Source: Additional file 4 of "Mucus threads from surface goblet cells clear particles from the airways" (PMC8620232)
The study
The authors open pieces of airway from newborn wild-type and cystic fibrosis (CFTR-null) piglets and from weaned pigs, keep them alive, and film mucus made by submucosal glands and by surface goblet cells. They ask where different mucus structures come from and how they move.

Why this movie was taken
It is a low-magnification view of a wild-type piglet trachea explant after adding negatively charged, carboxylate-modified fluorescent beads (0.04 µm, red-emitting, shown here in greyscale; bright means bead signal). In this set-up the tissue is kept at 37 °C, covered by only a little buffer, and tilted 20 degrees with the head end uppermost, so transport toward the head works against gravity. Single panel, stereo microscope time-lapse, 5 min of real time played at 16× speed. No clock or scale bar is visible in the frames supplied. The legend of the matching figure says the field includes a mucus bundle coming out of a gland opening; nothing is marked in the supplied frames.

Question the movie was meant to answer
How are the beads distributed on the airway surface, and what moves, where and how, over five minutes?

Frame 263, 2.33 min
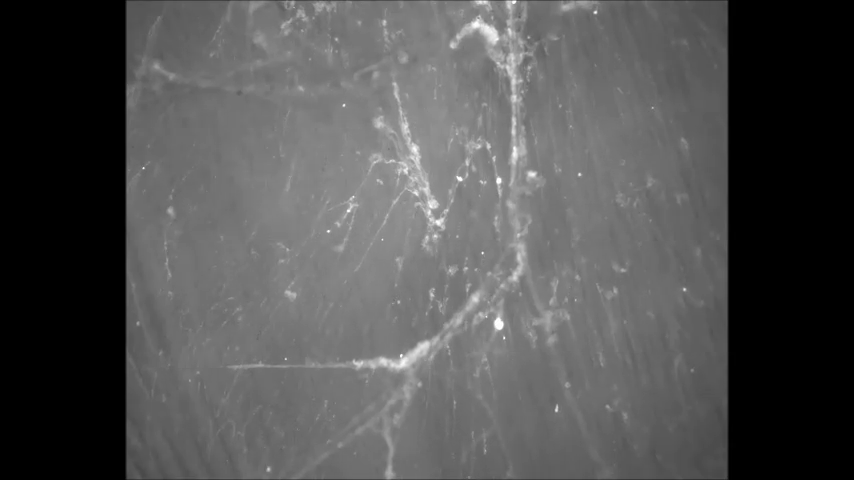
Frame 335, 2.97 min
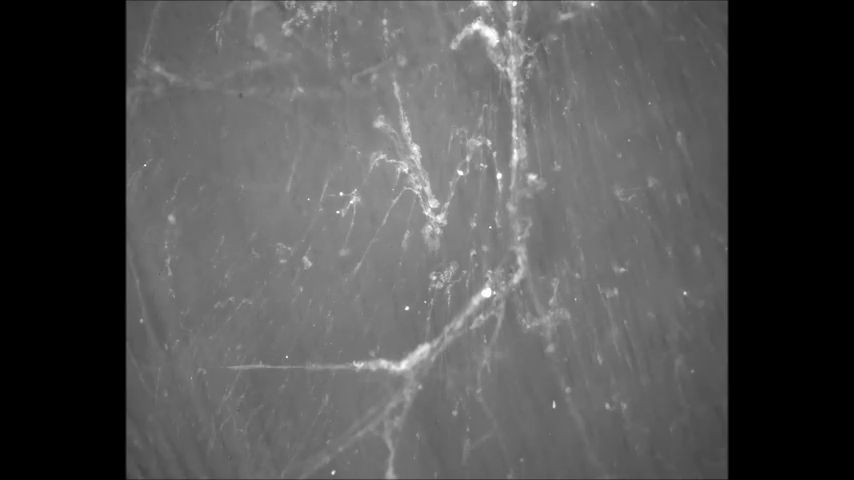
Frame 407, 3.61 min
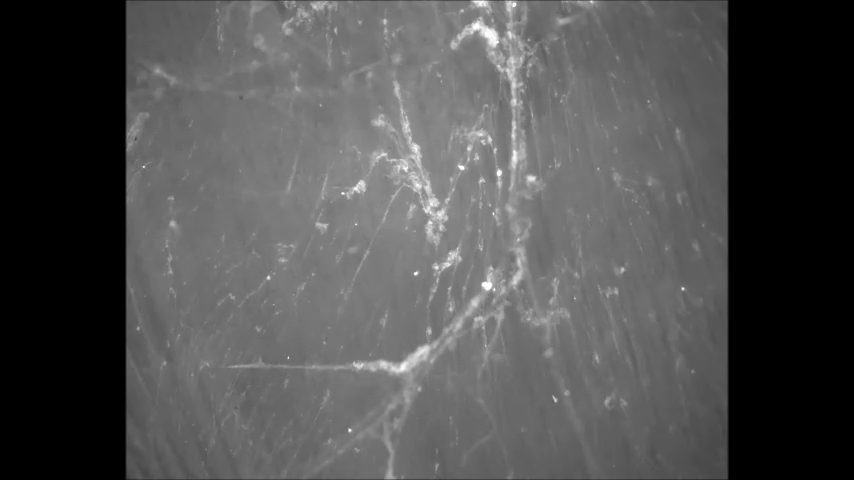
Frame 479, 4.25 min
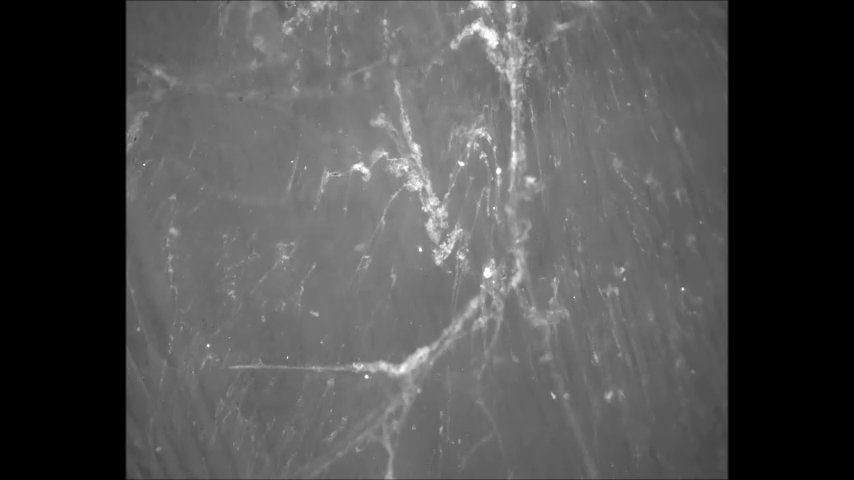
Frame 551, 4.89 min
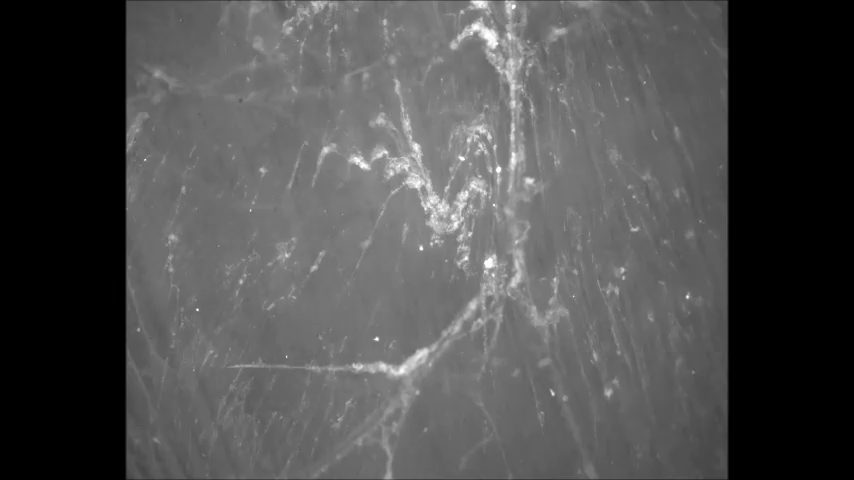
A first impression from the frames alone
A held strand grows on its upstream side by capturing and folding arriving mucus. Frames: a tuft, a folded net with legs and a long-tailed fleck arrive one after another, slow, contact the strand and compact; the free end is folded downstream into the second limb of a V. The strand becomes much bulkier while hardly moving. Inference: a tether turns a thin strand into a trap, and ciliary drag packs loose threads into a dense aggregate. Such growth could raise drag until the tether fails, or seed a plug if it does not. Part of the brightening is probably continued bead binding.

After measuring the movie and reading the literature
Stalled airway mucus strand grows as debris docks
In one piglet windpipe, a mucus strand that is barely moving gets about three times bulkier at its lower end in under three minutes, because four loose pieces of mucus swept up from below join it and stay until the film ends; the source paper already describes this kind of docking.

Three things could not be tested: whether pieces touch in depth, what holds the strand, and how many passing pieces fail to join. The account below covers one strand in one wild-type explant.

Much of the loose mucus here moves headward, but one textured strand does not. After local registration its tip knot, middle and upper part shift by at most 2 pixels (about 17 um) between frames 263 and 562. Meanwhile its lower end changes from a thin tip to a bulky V.

The growth is real. Bright area in the tip box rises from 515 to 1626 pixels, while the upper part of the strand (391 to 374) and the vertical bundle (235 to 230) do not grow. Signal per bright pixel does not rise, so material was added. Before about frame 160 several structures brighten together, probably beads or focus.

Four pieces arrive, and all four are still joined when the film ends, although the last is followed for only about 10 frames. A small tuft collects under the tip. A net with trailing legs forms upstream and joins. A long-tailed tuft comes up at about 18 um/s and slows to about 4. A second net follows. Area just upstream falls as the V gains area.

One part of the first reading is wrong. The strand does not fold over. The second limb is the arriving net, joined at its lower corner and swinging upward, then lengthened by later arrivals.

Several measurements limit the reading. Slowing at contact is clean in one of four pieces; the net sped up while joining. The V's left half shrank late. A lateral arm grew 4.1 times, and an arch and a bundle spot also grew, so the upstream tip is not special.

Docking onto a slow strand is the simplest account. A tether as cause is inference: no anchor is visible, and the net already had threads running up and to the right, so reeling-in may contribute. Rising drag, tether failure and plugs are untested.

Of two other movies measured, the charcoal one shows clear docking, on a flank; the bead one shows thickening only.

The source paper already says threads are trapped on bundles and assemblies dock and thicken, and Fig 3A marks this net before and after joining. Related work covers entangling bundles, pinning, CF accumulation and build-up on stalled objects. A measurement remains. Printed panel times seem not to match the movie, so speeds are approximate.

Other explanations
(1) Continued bead binding to a fixed strand: fits the rise before frame about 160; against it later, flat upper strand and vertical bundle, no brightening per pixel, visible arrivals. The horizontal bundle did grow 1.2x, so a small share may remain. About 5% as main cause after frame 263.
(2) Overlap in projection: the paper says threads pass under bundles, and net ii's continued motion fits partly. Against: tuft i stays under the tip for about 290 frames, tuft iii slows, none of four leaves. About 10%.
(3) Reeling-in along pre-existing threads: fits threads at frames 375-410, the pivot and net ii's speed-up. About 40% as an important contributor; compatible with docking.
(4) Strand's own end folding: rejected, limb traced to the net. About 3%.
(5) Drift or focus artefact: rejected after local registration with in-frame controls. About 1%.

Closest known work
Nearest is the source, PMC8620232 (opened): same docking and thickening, same net in Fig 3A. Left as new: only the measured growth of one strand and the finding that the second limb is arriving material.
PMC5596833 (passages opened): bundles move intermittently, entangle and gather into thicker bundles, held at several points, possibly by MUC5AC.
PMC10661087 (passages opened): model in which flow drag plus transient pinning buckles and turns a strand; no accretion of arriving mucus.
PMC9060506 (passages opened): CF strands that fail to break accumulate and block transport; not tested here.
PMC13345036 (preprint, passages opened): small particles gather in strand-like shapes and capture large ones; nanoparticles on strands accumulate round a metal ball. Similar build-up on a stalled object, but a foreign one.
PMC4346163 and PMC6485365: tried, not in the open collection.

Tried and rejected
Whole-field registration: upper and lower field drift differently; local registration used. Small-step tracking can hide slow drift, so stillness was retested with fixed templates. Back-tracking the net before frame about 370: probably locked on a static line at y about 267. Net iv after contact: scores down to 0.39, not used. Folding of the free end, and bead binding as sole cause: rejected. Upstream preference: not supported, since side sites grew as well. Drag increase, tether failure and plug seeding: no data. Not done: counting pieces that passed without joining, and measuring leg length.

